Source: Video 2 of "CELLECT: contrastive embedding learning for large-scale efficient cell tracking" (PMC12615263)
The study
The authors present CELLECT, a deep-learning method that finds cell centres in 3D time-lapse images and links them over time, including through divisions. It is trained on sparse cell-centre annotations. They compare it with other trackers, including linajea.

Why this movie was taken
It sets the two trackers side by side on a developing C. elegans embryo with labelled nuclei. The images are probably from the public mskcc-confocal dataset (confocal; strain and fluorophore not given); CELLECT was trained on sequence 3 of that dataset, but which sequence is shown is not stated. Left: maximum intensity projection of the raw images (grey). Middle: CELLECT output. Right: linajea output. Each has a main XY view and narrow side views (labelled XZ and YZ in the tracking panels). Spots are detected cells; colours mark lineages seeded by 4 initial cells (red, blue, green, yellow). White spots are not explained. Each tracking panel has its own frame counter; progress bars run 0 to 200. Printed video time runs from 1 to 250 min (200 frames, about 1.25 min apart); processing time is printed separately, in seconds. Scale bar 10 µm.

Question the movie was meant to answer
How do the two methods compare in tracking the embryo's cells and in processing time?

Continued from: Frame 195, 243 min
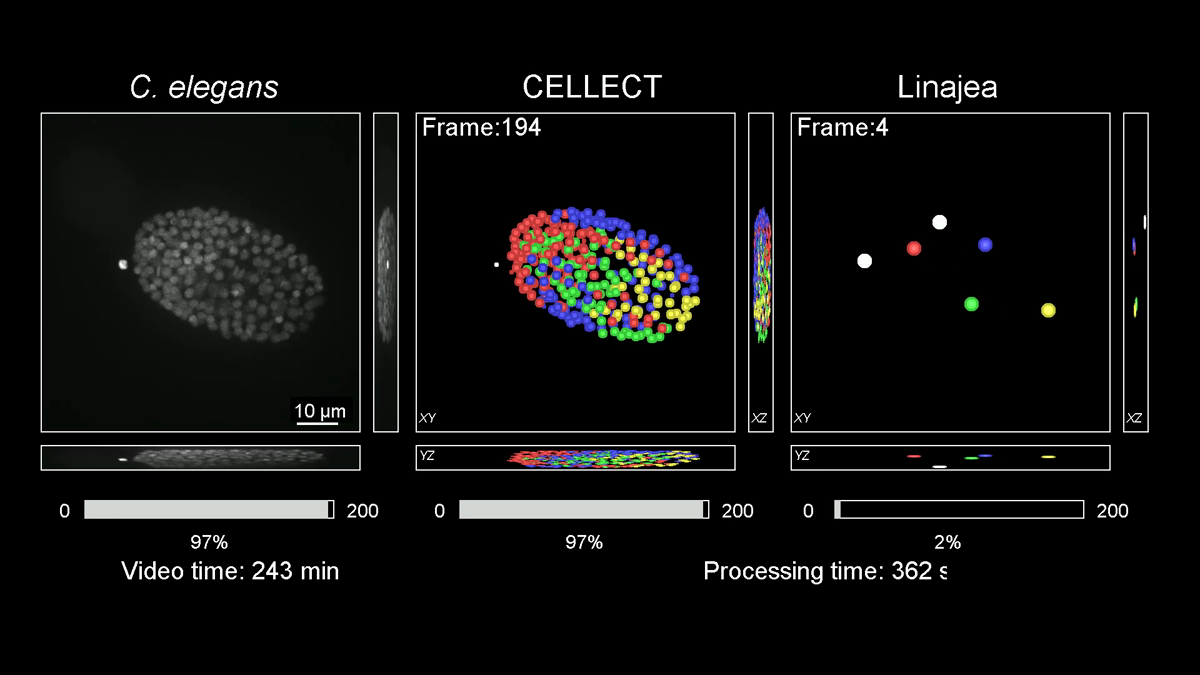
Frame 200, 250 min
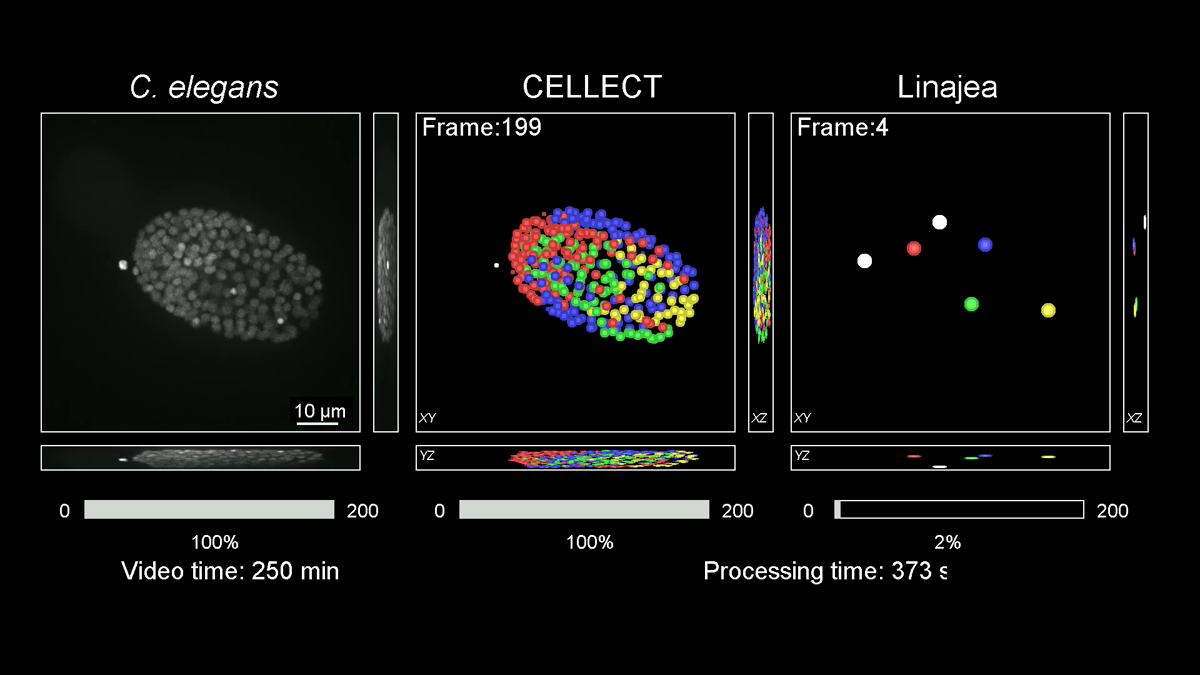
The embryo ends the movie mostly between divisions, as expected only 30 min after an AB round whose cycle had already stretched to about an hour. Most nuclei stay round and smooth from 243 to 250 min, with no new wave of chromosome bars and no elongation, so body shaping has not visibly begun.

At least three isolated nuclei do the opposite and condense. One in the posterior interior turns small and about twice as bright as its neighbours, another near the posterior edge shrinks and brightens steadily to 250 min, and a third on one flank is a daughter of the cell that divided near 239 min. This daughter is still a compact bright ball about 10 min after separation, while its sister has faded to an ordinary nucleus. None of the three splits, and dividing cells here lose their condensed look within about 5 min, so dying cells with condensing chromatin are more likely than late mitoses. The first programmed cell deaths occur around this age in other embryos, often soon after a cell is born, but no death marker is present to prove it. Tiny new red-lineage detections at the anterior edge lack obvious mitotic figures and may be tracking errors.

CELLECT finishes all 200 frames (0–199) in 373 s; linajea is at frame 4, still before the founders divide. The movie therefore compares speed, but cannot compare their lineage accuracy, and CELLECT's suspected mislinks remain unresolved.

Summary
The *C. elegans* embryo divides its fixed volume into ever smaller cells, each founder lineage keeping its own cell-cycle clock. It starts at about four cells (1 min). AB-derived nuclei divide in near-synchronous rounds by 16 and 32 min, at about 52, 83, 120 and 162 min, then in a spread-out round peaking near 220 min. Probable EMS and P2 divide separately near 19 and 22 min, giving about 12 cells by 32 min; 24 follow by 57 min. MS then precedes E, C and P3. Unequal inheritance of cell-cycle regulators may contribute: in other embryos EMS receives more cyclin B3 than P2 (PMC7255879). Both probable E daughters move inward by about 6–7 µm between 57 and 88 min, suggesting gastrulation, and divide near 90 min. The presumed germline precursor P4 divides only at 138–140 min, leaving two bright daughters.

By 250 min small, mostly interphase nuclei, probably more than 300, fill an unelongated embryo. At least three compact nuclei that condense without splitting are probably early cell deaths. Lineage names are inferred from position and timing.

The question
The movie answers the question only partly. It is clear on speed: at 250 min CELLECT has finished frames 0–199 in 373 s, while linajea is at frame 4, roughly a fifty-fold difference as displayed. Hardware and start-up costs are not shown, so this is not a general benchmark.

It cannot compare accuracy, because linajea never reaches a division; the 57, 151 and 213 min frames all show it still on the founders. CELLECT follows the expected expansion, with 24 cells at 57 min. However, one AB daughter there probably joins the EMS lineage, and ABa-labelled cells scattered posteriorly at 213 and 250 min may be mislinked. Ground-truth lineages are needed.

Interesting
1. AB cycles lengthen from about 16 to nearly 60 min (roughly 16, 20, 32, 37, 42, 58) and lose synchrony. Falling maternal replication factors, checkpoint activity or zygotic control could explain this. I am confident of the trend, not the cause. S-phase reporters, with checkpoint or transcription depletion, would test it.

2. Interphase nuclei hold a nearly constant brightness from about 70 to 155 min, then roughly double by 250 min, most strongly in the anterior. An out-of-focus glow beside the embryo does not brighten, so a display change is unlikely. The embryo may be making more marker, or smaller nuclei may concentrate it; overlap of more nuclei in projection could contribute. I am fairly sure of the late rise, not its cause. Integrated intensity per nucleus in 3D, plus a transcription block, would separate these.

3. The inner presumed polar body dims by 25 min, loses its shape from 83 min and is gone after 98 min, while the outer one persists. This matches the roughly 86 min that engulfed second polar bodies take to lose their histone label in other embryos (PMC11581207), so it was probably engulfed and digested by a cell. I am confident it disappears, less sure of its identity or fate. Membrane and lysosome markers, or blocking engulfment, would test this.

